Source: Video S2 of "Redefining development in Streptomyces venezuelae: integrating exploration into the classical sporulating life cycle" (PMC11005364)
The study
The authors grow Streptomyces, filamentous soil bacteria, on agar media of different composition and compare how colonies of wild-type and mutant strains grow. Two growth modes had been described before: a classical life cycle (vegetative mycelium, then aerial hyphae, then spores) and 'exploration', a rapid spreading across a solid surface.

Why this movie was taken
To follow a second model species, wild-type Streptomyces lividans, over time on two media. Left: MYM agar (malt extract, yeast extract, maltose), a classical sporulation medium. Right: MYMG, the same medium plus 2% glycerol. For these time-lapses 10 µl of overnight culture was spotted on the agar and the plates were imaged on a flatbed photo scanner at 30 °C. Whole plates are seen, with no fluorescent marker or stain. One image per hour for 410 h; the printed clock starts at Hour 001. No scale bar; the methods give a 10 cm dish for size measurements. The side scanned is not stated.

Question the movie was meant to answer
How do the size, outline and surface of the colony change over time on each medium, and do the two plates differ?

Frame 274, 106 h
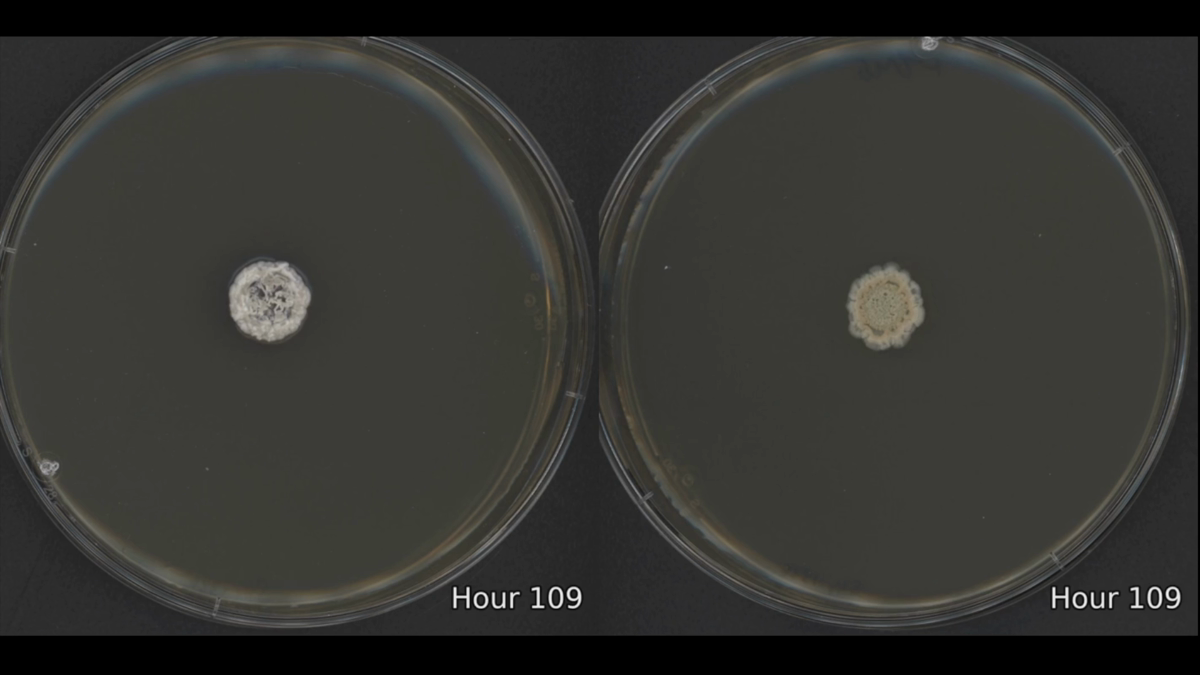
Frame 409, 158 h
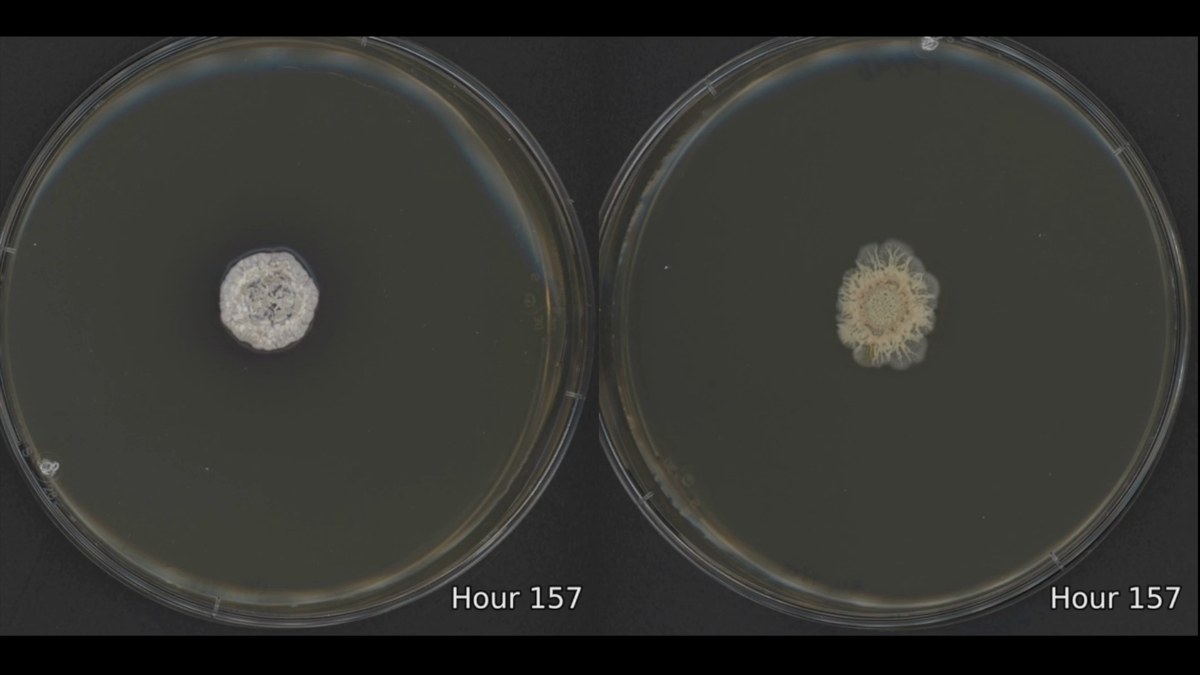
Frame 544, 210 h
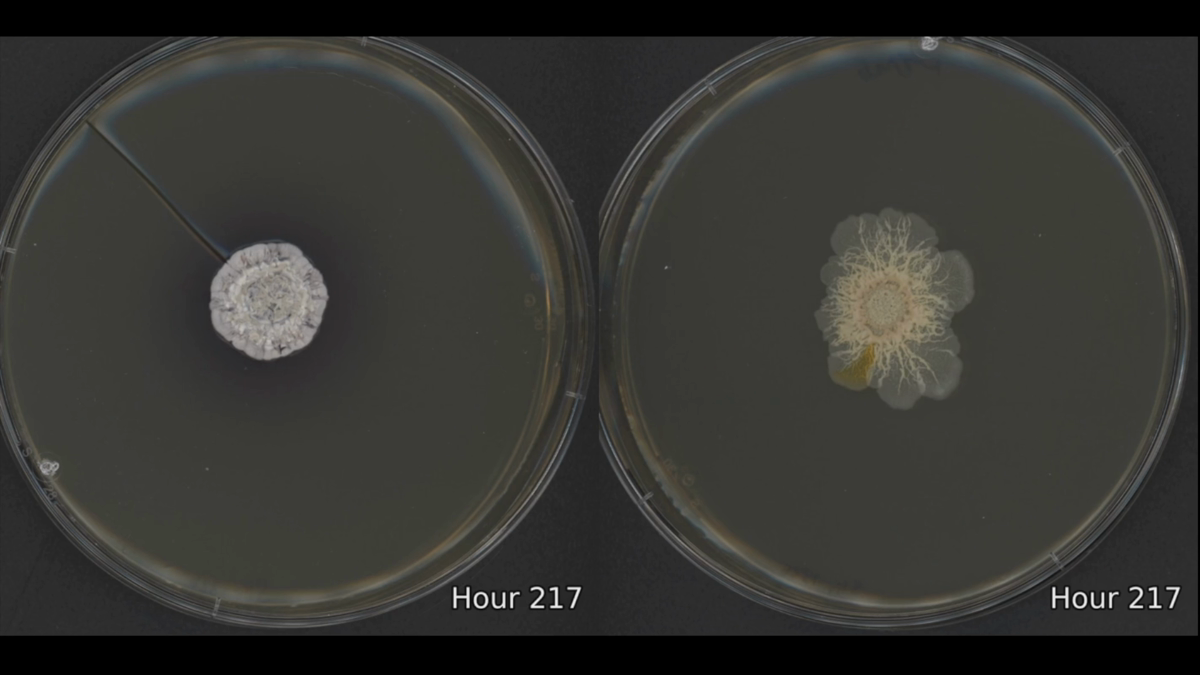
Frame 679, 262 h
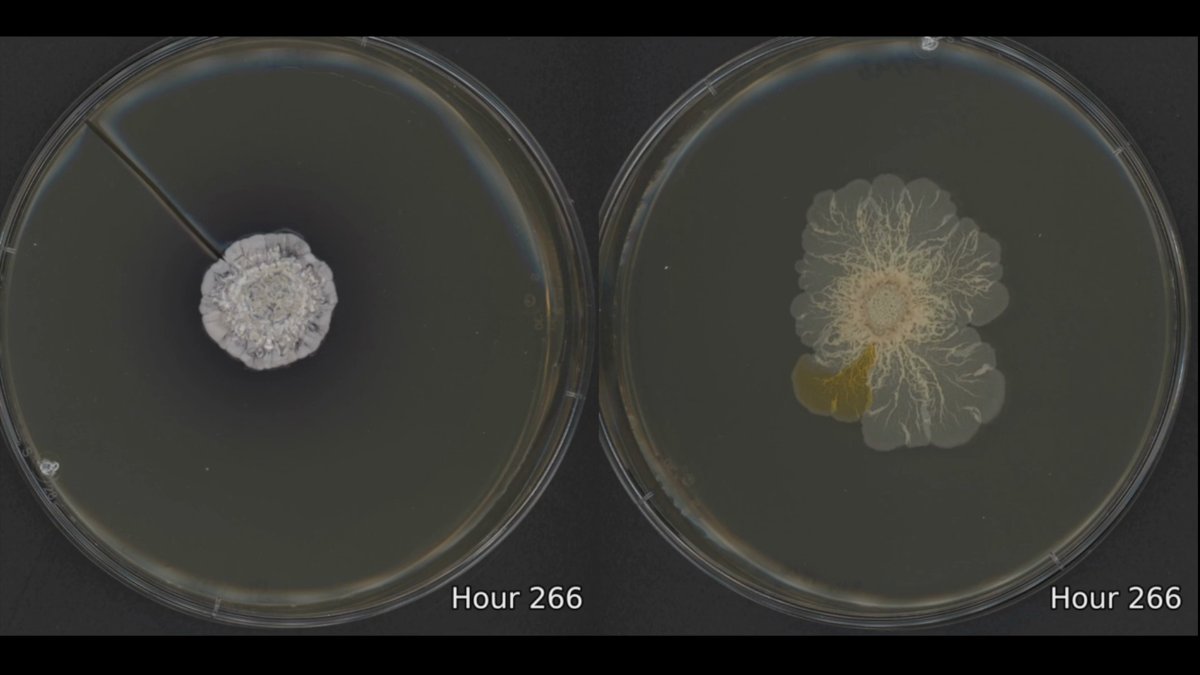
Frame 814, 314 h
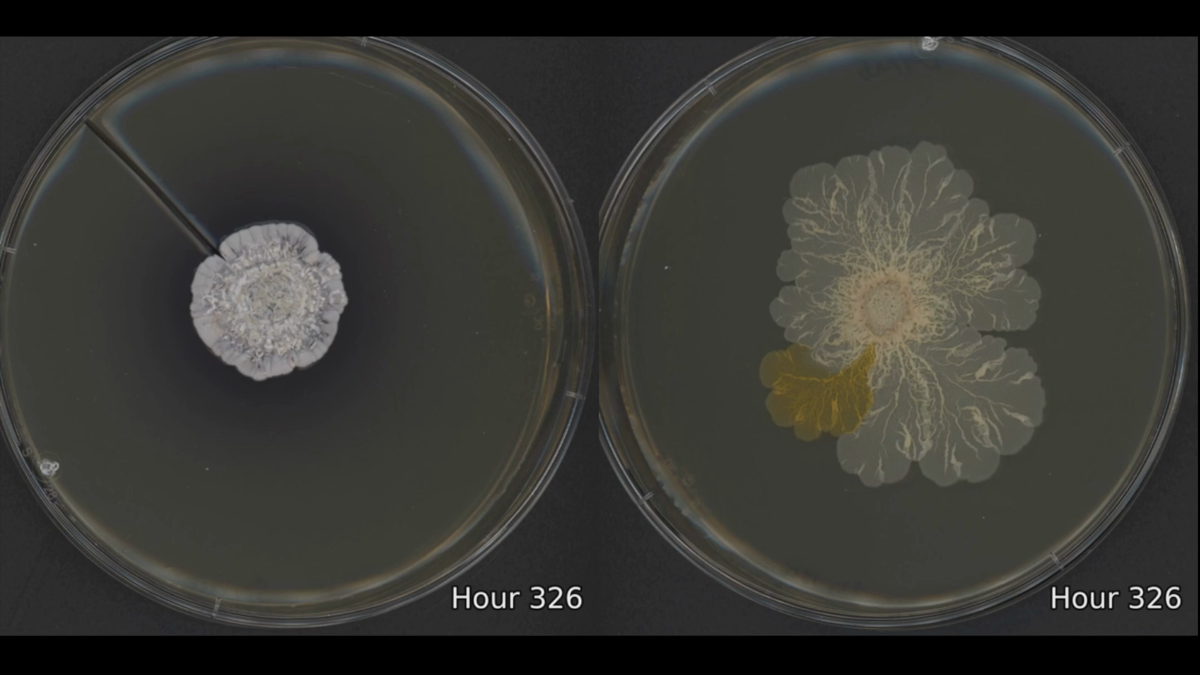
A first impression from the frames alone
The agar fractures from the colony margin outward, slowly, on the MYM plate only. Seen: a small hooked mark appears at the colony edge around printed Hour 169. A straight radial crack then lengthens away from the colony over at least two 12 h intervals, nears the dish edge by about Hours 193-205 and later widens. Progress is roughly 1 mm per hour if the dish is 10 cm. The much larger MYMG colony has no crack. Inference: the crack seems to start at the colony, so the colony may concentrate stress by adhering, contracting, growing into the agar, drying it locally or softening it enzymatically. Slow growth suggests drying-driven or fluid-limited fracture rather than one sudden tear. S. lividans may also have agar-degrading activity, which would be worth testing.

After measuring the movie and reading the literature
Agar slowly cracks outward from a bacterial colony
On one of three filmed plates, a single straight crack in the agar appeared at the edge of a Streptomyces lividans colony about seven days in, crept to the dish wall over about a day and a half at roughly 1 mm per hour, and kept widening afterwards; why it formed was not tested.

One crack formed on one of three filmed plates. Its cause is untested: there is no uninoculated plate, inert-disc control, replicate or humidity record, and none can be obtained from these files.

What is seen is clear. On the S. lividans MYM plate a mark appears at the upper-left colony margin at frames 419-421, about printed hour 168, and becomes a straight line running outward. Its tip advances for about 34 h at 9, then 7, then 3 px/h, roughly 1.5 to 0.5 mm/h if the dish is 10 cm, with a last 11 px jump to the wall. Six control paths stayed flat. The meniscus is then interrupted in a V, the band widens from about 6 to 25 px and a notch is seen in the colony. Dish marks stay put. I infer a real opening fissure; its depth is not seen.

The first reader's proposed refutation, a start at the wall or on a visible scratch, did not occur. That locates nucleation, not the source of stress. Incubated agar dries, shrinks and often leaves the wall (PMC5253732), so drying tension released at a weak colony margin is my preferred reading, at about 60%. Against it, the same paper had gels on smooth dishes thinning vertically without detachment, the other plates did not crack, and I found no measurable agar displacement, though the specks used may be dust.

Colony-driven stress, about 25%, draws on a sloped-looking band around the colony before fracture, but blue pigment contributes to that signal. Colony drift is steady with no step at cracking, patches within the colony disagree, and those beside the notch do not clearly part. No softened halo was seen; late dark spots in the colony are unexplained. A chance flaw remains possible with one event.

'MYM only' is one plate against one, with glycerol and colony type confounded. Video S1 shows no crack by eye, though the line detector rose late there, probably from the growing margin. The paper's own day-14 S. lividans MYM plate has no open crack, so this is not a regular result; a faint line on the YP plate is unreadable.

The passages and figures I read do not report it; Fig S4 could not be displayed and Figs 2-5 were not viewed. The searches found no colony-nucleated agar crack, but they covered only titles and abstracts. I score it a real single event of a familiar kind, gel fracture, with little biology yet shown.

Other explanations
1. Colony-generated stress (adhesion, contraction, ingrowth, wedging by growth) as main driver: about 25%. For: origin at the margin; before cracking (frame 409) a bright, bluish-tinted band 4-5 px wide at the top of the MYM colony, narrower on MYMG, read as sloping agar. That reading is weakened because the MYM blue pigment halo also raises the blue signal, and one lighting direction cannot give the sign of slope. Against: no step in colony motion; the crack crosses ~30 mm of cell-free agar and keeps opening at the wall.
2. Enzymatic weakening: about 4%. No liquefied halo seen. Dark spots appear inside the colony only at frames ~1003-1063, about 230 h after onset, and are unexplained. SLI3471 is listed as dagA in an array of a strain overproducing S. coelicolor dagA; this does not settle native activity.
3. Invisible flaw from pipetting, pouring or handling: about 10%. Nothing visible on the path before onset, but one crack on one plate is what a chance flaw would give.
4. Imaging or splice artefact: under 1%.
Medium difference: glycerol as a humectant in MYMG is confounded with the different colony; untested.

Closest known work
PMC5253732 (opened, keyword passages): drying of agarose gels in Petri dishes. Same: incubated gel loses water, shrinks, often detaches from the wall; gels rupture in a brittle way. Differs: no colony and no radial crack in the passages read. It cites Divoux et al. 2015 on delayed detachment in agar plates, not found by search, not opened.
PMC7823598 (opened, keyword passages): B. subtilis biofilm-agar interface; no agar cracking found.
PMC4511581 (opened): S. lividans overproducing agarase; no plate cracking in passages read.
Not opened, abstract openings only: PMC9802340 (Serratia colonies stress gels), PMC4531784 (fungal colony pressure), PMC11389785 (drying cracks in colloids).
Left as new: one time-resolved crack that begins at a Streptomyces colony margin. Searches of titles and abstracts found no direct match, which is weak evidence of absence.

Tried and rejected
Radial line detector without baseline: confounded by wall features and colony growth, dropped. With baseline: MYM coherent fraction 0.88-1.0 from frame 465; MYMG cell-free annulus 0 at frames 545, 605, 705, but 0.09-0.23 near 80 degrees in the inner annulus at frames 445-505 where the colony was entering; S1 0 at frames 100 and 120, then 0.14 at 140 and up to 0.68 at frame 230 near 52 degrees. I attribute these rises to the growing margins because no crack is visible by eye; that was not tested separately, so S1 is 'none visible', not a clean zero.
Specks as strain gauge: rejected. Bright ones barely move, several faint ones move 1-3 px late and are unreliable.
Colony displacement: centre drifts ~2.8 px downwards over frames 261-606 at a steady rate from well before the crack, no step; other patches disagree (north patch 0.2 px, west patch ~1.2 px down and 1.3 px left), so texture change by growth contributes and it is not a stress measure.
Patches on both sides of the notch moved 0.7 px or less, no clear parting: does not support the colony being pulled apart; the notch may be growth around the crack.

